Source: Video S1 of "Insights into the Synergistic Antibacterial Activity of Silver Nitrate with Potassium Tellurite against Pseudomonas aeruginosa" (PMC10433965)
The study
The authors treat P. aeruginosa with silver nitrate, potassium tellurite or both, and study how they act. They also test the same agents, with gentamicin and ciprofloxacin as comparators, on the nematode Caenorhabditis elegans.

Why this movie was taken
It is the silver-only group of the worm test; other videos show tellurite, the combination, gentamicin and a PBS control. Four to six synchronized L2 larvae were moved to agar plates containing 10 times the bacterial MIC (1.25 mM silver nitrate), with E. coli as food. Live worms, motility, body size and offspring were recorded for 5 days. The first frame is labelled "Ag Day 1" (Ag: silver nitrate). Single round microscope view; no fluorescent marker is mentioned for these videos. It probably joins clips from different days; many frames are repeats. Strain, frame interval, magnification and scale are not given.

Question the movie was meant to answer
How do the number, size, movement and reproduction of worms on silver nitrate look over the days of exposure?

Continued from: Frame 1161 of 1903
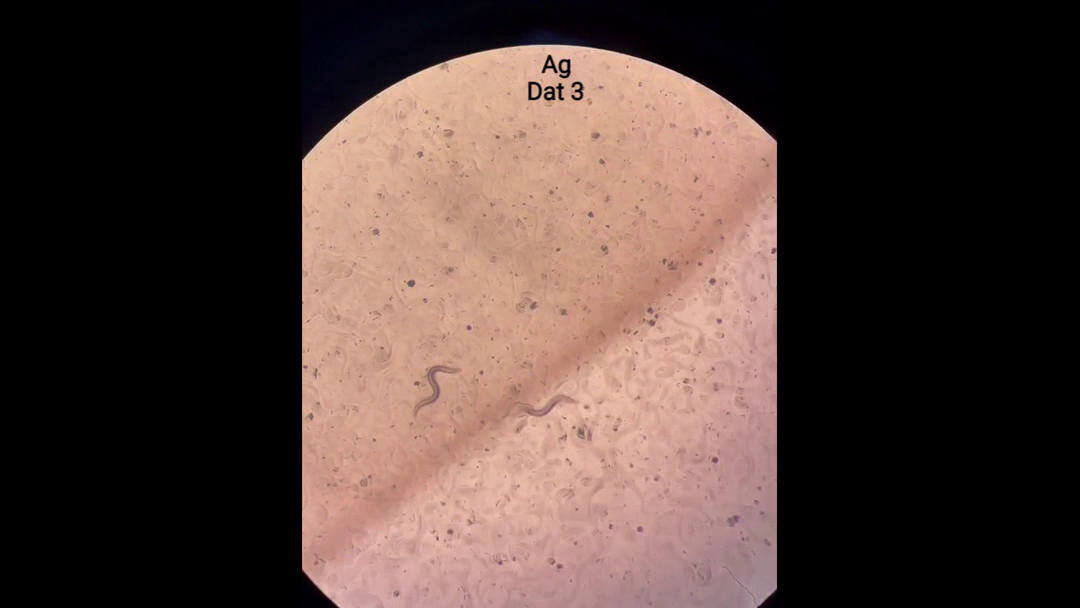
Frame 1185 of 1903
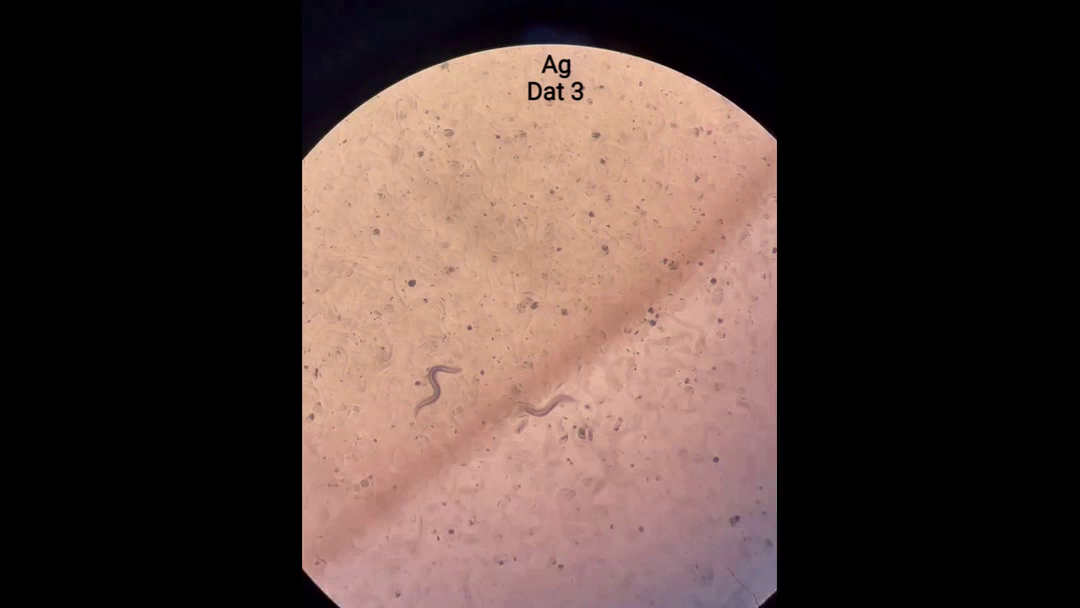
Neither Day 3 worm visibly crawls over this short interval. The worm beside the diagonal band holds its crest and trough at the same distance from the dark particle cluster, and the other keeps its S-shape beside the same specks. For the band worm, this is probably a pause or very slow progress rather than lost function: its motor circuit and muscle drove a clear advance earlier in this clip, and at that average pace it would now cover only a few percent of its length. The S-shaped worm remains untested, because dwelling on food, quiescence and impairment by silver would all look the same here.

The sinuous marks beyond the band fade in place as image detail drops, so their loss does not mean that larvae crawled away, and any eggs or tiny larvae there would now be harder to detect. Body size is unchanged, and no offspring can be recognised.

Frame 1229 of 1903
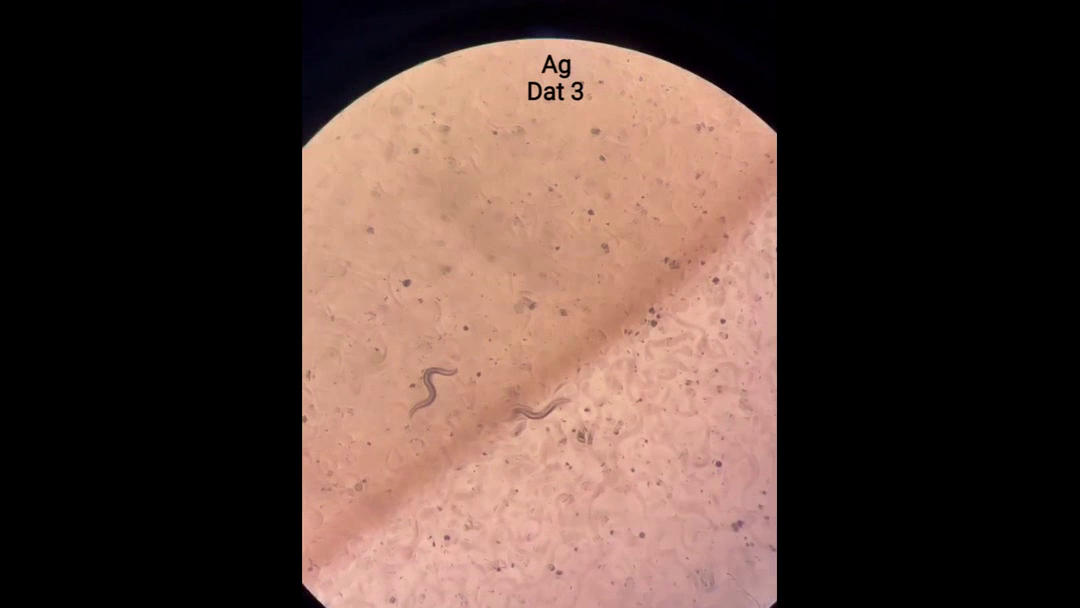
Neither Day 3 worm makes a clear crawling advance, so this stretch adds little about silver's effect on motor nerves or muscle. The S-shaped worm keeps its bends beside the same specks. The worm by the diagonal band slips slowly back from the dark particle cluster by roughly a twentieth of its length, a drift spread over the interval rather than a single step. Its bends are not clearly re-formed, and refocusing makes so small a retreat uncertain. If real, it could be the start of a reversal, which healthy worms also make.

Beyond the band, the sinuous marks return in their former places as light and focus improve, which strengthens the case for old tracks left by repeated crawling rather than live larvae.

In untreated worms, egg-laying could begin around this age, but no eggs can be recognised inside or outside these worms. Some fixed specks are probably close to egg size, so delayed reproduction cannot be concluded.

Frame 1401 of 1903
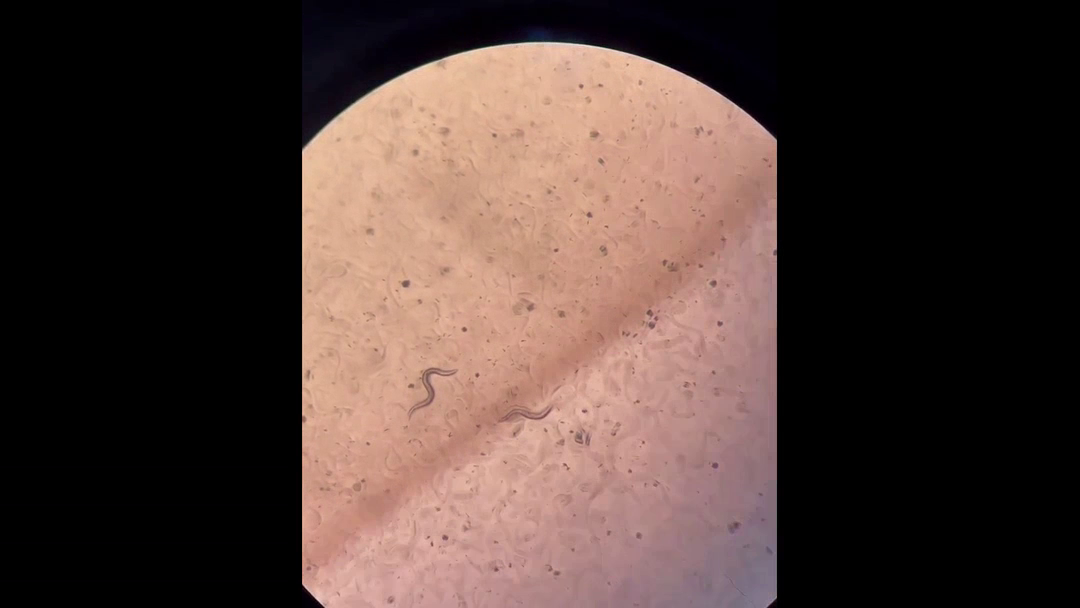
The worm beside the diagonal band has reversed its direction of travel, so its motor circuit can still switch gears after three days on silver. It withdraws from the dark particle cluster by roughly a fifth of its length, in the first half of the interval, then nearly stops. Its curve re-forms from a simple trough into a crest and trough, which fits a bending wave driven by muscle. The earlier slip backwards, which I doubted because of refocusing, was therefore probably the start of this retreat.

In other work, *C. elegans* switches direction when command interneurons shift drive between forward and backward motor neurons (PMC5780044). The head is not resolved, so which phase was backward is unknown.

The S-shaped worm still holds its bends beside the same specks, as it has throughout this clip. This prolonged stillness makes quiescence or impairment worth considering, but cannot separate them from death.

The sinuous marks stay fixed as tracks would, and neither growth nor eggs can be recognised.

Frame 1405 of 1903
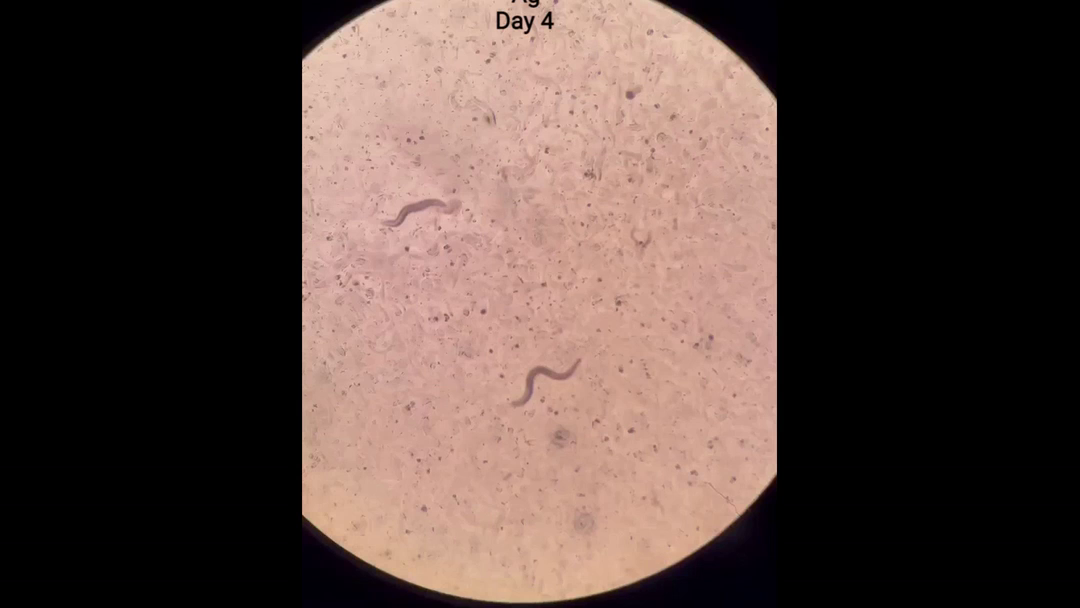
At least one worm has probably kept growing on silver during another unseen day. In the new field labelled Day 4, the lower worm is roughly a fifth longer than the longer Day 3 worm, although the field has a similar radius, while the upper worm is about as long as the shorter Day 3 worm. The lower worm's intestine is therefore probably still supplying nutrients for moulting and growth; the upper one lags, but these may be different individuals.

Both bodies hold curved crawling postures, the lower one a deep S, but a new clip cannot yet show movement. The upper worm ends beside a pale, blurred lump, which could be its own end out of focus or material on the agar; injury cannot be inferred.

Untreated worms transferred at L2 would usually be fertile adults with offspring by now, and small larvae do accompany the Day 4 adults in the paper's PBS control movie. Here a pair of short, dark curves folded against a speck could be small larvae, but one view cannot separate them from debris. Whether silver delays reproduction is open.

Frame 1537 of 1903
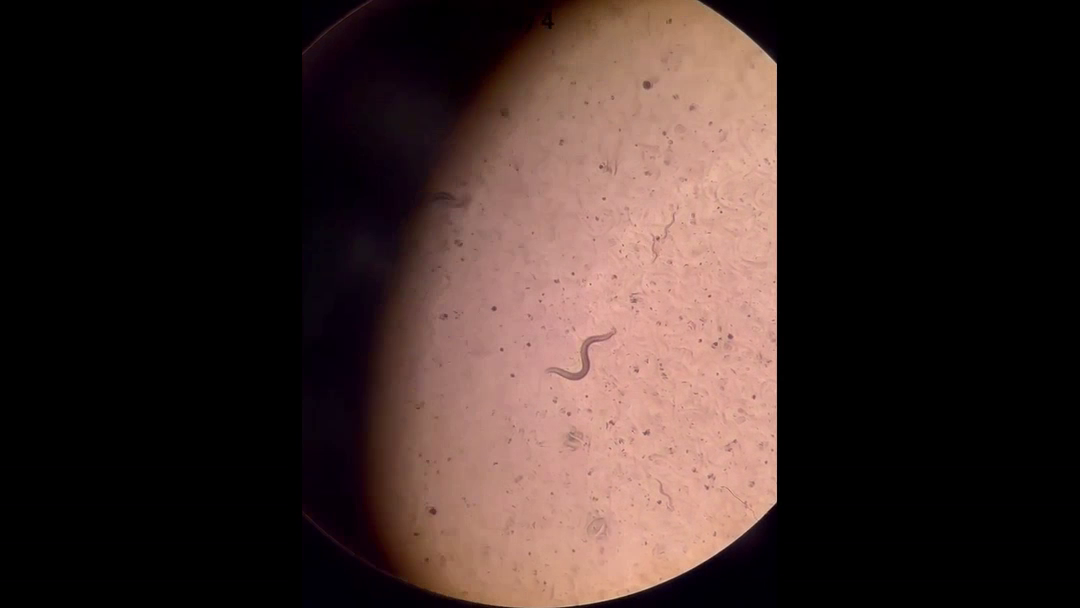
At Day 4 on silver, the worms have reproduced. The pair of short curves folded against a dark speck uncoils into two slender larvae that stretch out in opposite directions from it, a muscle-driven change that tracks or fibres could not make. Each is a little under a third as long as the lower adult and slightly shorter than the Day 1 worms, so they are most likely young offspring. A third thin shape of the same size comes into focus near the lower field edge, though its movement cannot yet be separated from refocusing. Live young imply that at least one adult made viable eggs that hatched, although none of the eggs can be recognised.

The lower adult crawls too. After a slight initial slip back, it advances by about a third of its body length away from the ringed specks, with crest and trough exchanging places, so its motor neurons still alternate dorsal and ventral contraction.

The upper worm keeps its curve beside the same specks until shadow covers it, and the pale lump stays at its end; whether this worm is resting, impaired or dead remains open.

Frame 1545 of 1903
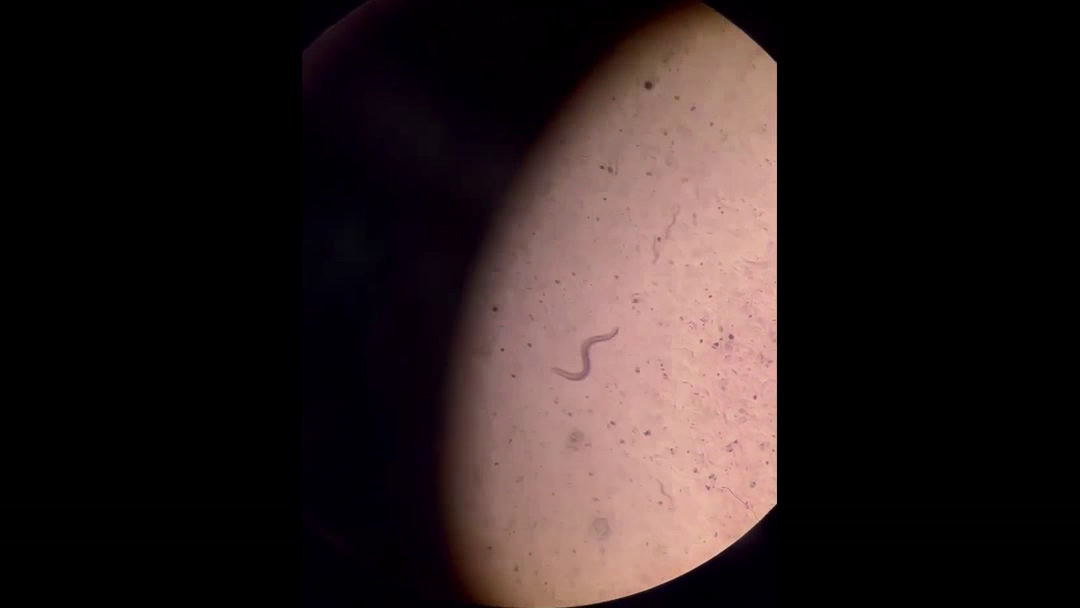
The lower Day 4 adult probably keeps crawling through these eight frames. It holds its S-shape while sliding forward by about two percent of its length against the surrounding specks, which matches its pace just before, so motor neurons and muscle are still driving the same slow wave. So small a step would prove nothing alone.

The small larvae keep their places and shapes as the light fades. Eight frames are too few for their slow movement to show, so this is not evidence that they have stopped.

The other worm is now hidden by shadow, not known to have left or died. Growth cannot be tested over so short a time, and no further offspring appear.

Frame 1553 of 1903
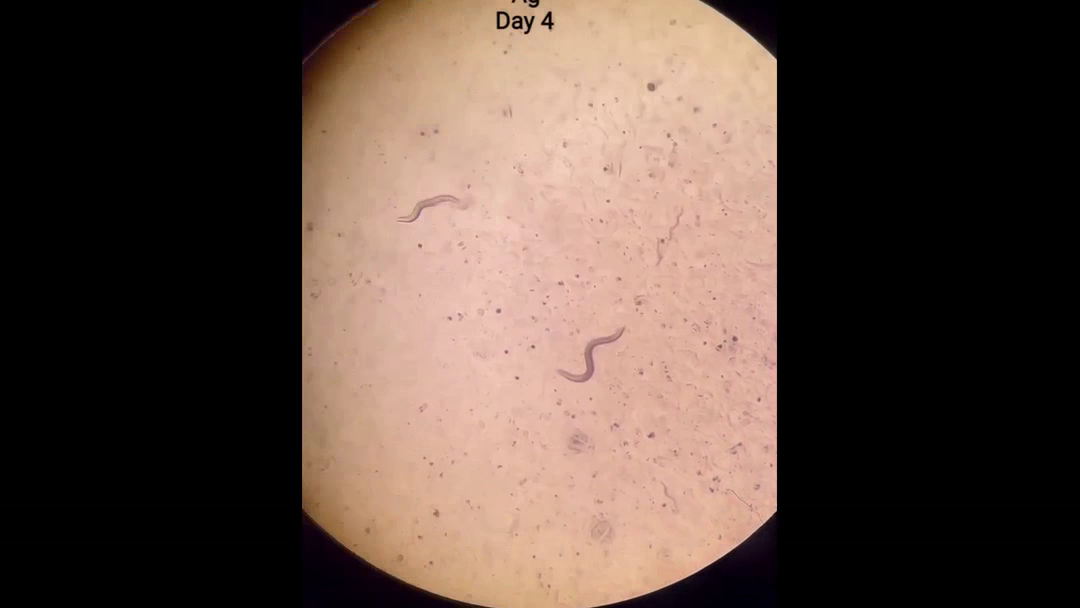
The two Day 4 adults give opposite signals: one keeps crawling slowly, while the other has stayed in place. As the shadow clears, the upper worm reappears with the same gentle curve and the same pale lump at its end, so it did not leave. Its body looks paler than its neighbour's, with two dark edges that seem open at one end. That look is weak evidence for a shed cuticle or an emptied body, because the living Day 3 worms showed the same paired edges when slightly out of focus. Prolonged rest, impairment and death all remain possible, and silver cannot be blamed from one individual.

The lower adult keeps its S and gains perhaps two percent of its length over nearby specks, continuing at its earlier pace.

The small larvae return with the light in almost the same places, two beside the dark speck and one near the lower field edge. They make no clear movement in so few frames, but two of them have already uncoiled in this clip, so they are live young rather than tracks.

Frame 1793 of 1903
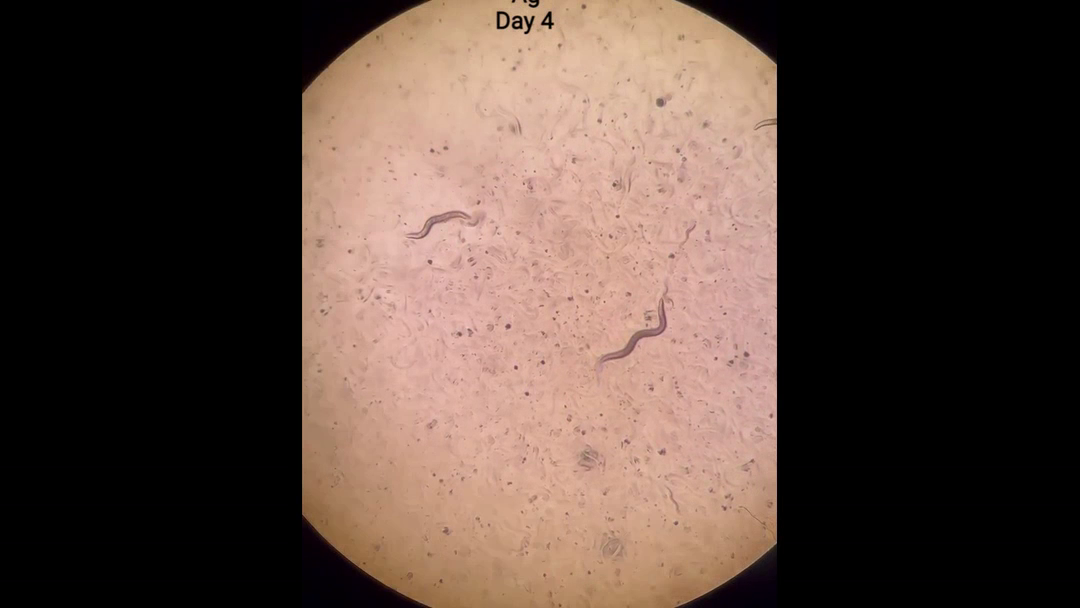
The young larvae now visibly crawl, which confirms live offspring on silver at Day 4. The pair beside the dark speck separates: the lower larva travels away from the speck by more than half its length toward the approaching adult, while the upper one moves roughly a quarter of its length the other way and then bends its leading end from side to side. The larva near the lower field edge slides along its own path by about two-fifths of its length. Their motor circuits therefore work although they probably developed and hatched on the silver plate.

The lower adult gains roughly two-fifths of a body length. It advances, slips back midway as its earlier posture returns, then moves on, bending its leading end around a small particle and meeting the lower larva. This fits a brief reversal and local steering, with body-wall muscle driving both phases.

Another adult-sized worm pokes a tapered end into view at the field's edge late in the interval. Neighbouring specks hold still, so it has probably crawled in.

The upper worm and its lump remain fixed. In sharper focus its body looks darker and more filled, which argues against a shed cuticle; quiescence, impairment and death remain possible. The dense curved marks around the larvae do not move and are probably tracks. No eggs can be recognised.

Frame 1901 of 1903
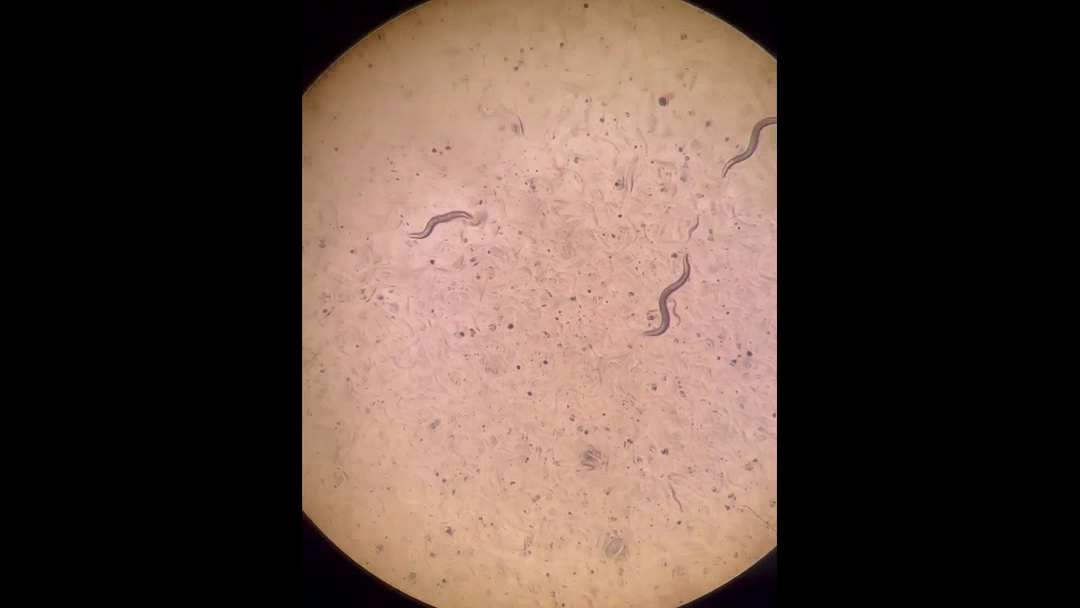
At Day 4 on silver, the crawling circuit works in at least two adults, and at a brisker pace than in the previous interval. The lower adult gains a little under half a body length on nearby specks in under half as many frames, its bends re-forming as its trailing end follows. The third worm was indeed crawling in: it steadily exposes a long, stout body in a regular wave, which argues against general paralysis or severe stunting.

The offspring stay active as well. The lower larva of the separated pair crawls past the adult in the opposite direction, covering roughly two-thirds of its own length close along the adult's flank, so the curl beside the adult is this larva rather than a new one. The other two larvae shift only slightly along their paths. At a little under a third of adult length, all three fit recently hatched young, so silver has not abolished reproduction; whether it reduces or delays the brood cannot be told from three larvae, and no eggs can be recognised.

The upper worm and its lump remain fixed, so quiescence, impairment and death are still unresolved.

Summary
*C. elegans* feeds by pharyngeal pumping and crawls by alternating dorsal and ventral muscle contraction. Food supports moulting, growth and eventually eggs, so size, movement and brood reflect health on silver.

On Day 1 (frames 1–485), four slender larvae crawled, and two of them reversed direction. The Day 2 clip (489–913) showed two worms, about one and a half times longer, that paused for long stretches before re-bending or sliding forward. On Day 3 (921–1401), worms were again a quarter to a half longer; one advanced and then backed away while its neighbour stayed still. On Day 4 (1405–1901), one longer adult crawled, another entered late and one never moved. Three small larvae uncoiled or crawled among them.

Silver therefore caused no general paralysis, growth arrest or sterility. One correction: the thin line near the field's lower edge recurs on Days 1, 3 and 4 and in the paper's PBS control movie, so it is probably a fibre in the optics, not a track.

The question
This movie answers partly. Survival cannot be counted: four, two, two and three older worms were seen on Days 1 to 4, but the field changes and there is no Day 5 clip. Size rose between labelled clips (frames 1, 489, 921, 1405), with the longest Day 4 worm nearly three times the Day 1 length if magnification was constant. Movement persisted (frames 369, 913, 1161, 1537 and 1901), although one worm on Day 3 and one on Day 4 stayed still. Reproduction occurred: at least three young larvae, a little under a third of adult length, were alive on Day 4 (1405–1901); no eggs were recognised.

Against the PBS movie, silver worms looked about a quarter to a third shorter on Days 2 and 3 relative to the field of view, and crawled less far per frame on Days 1 and 3. PBS worms also barely moved on Day 2, and also had small larvae on Day 4. Few worms, unknown playback speeds and possible changes of magnification make this only a hint of slower growth and movement.

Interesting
First, the motionless Day 4 worm keeps a pale lump at one end (1405–1901). It could be dead, quiescent or in a moult, with extruded tissue or adhering material. The immobility is clear; its cause is not. Touch tests, pharyngeal-pumping counts and high-resolution imaging would separate these.

Second, worms on silver bred by Day 4 despite looking shorter than PBS worms earlier. Silver might slow growth directly, or damage the *E. coli* and limit feeding. Confidence is low, because individuals were not followed. Other work reports reproductive toxicity of silver nitrate over several generations (PMC10094302), so brood counts from singly housed worms and their descendants would be telling, with bacterial viability and silver-pretreated food tested separately.

Third, crawling and breeding persist on a high nominal silver dose. Agar chloride or bacterial thiols may bind silver and lower exposure, as extracellular thiols protect bacteria from silver (PMC3984151); alternatively, worms may tolerate it. The explanation is a guess. Measuring free and tissue silver, low-chloride agar and an *mtl-2* metallothionein reporter, which silver ions switched on without stunting worms in one study (PMC5220357), would help.

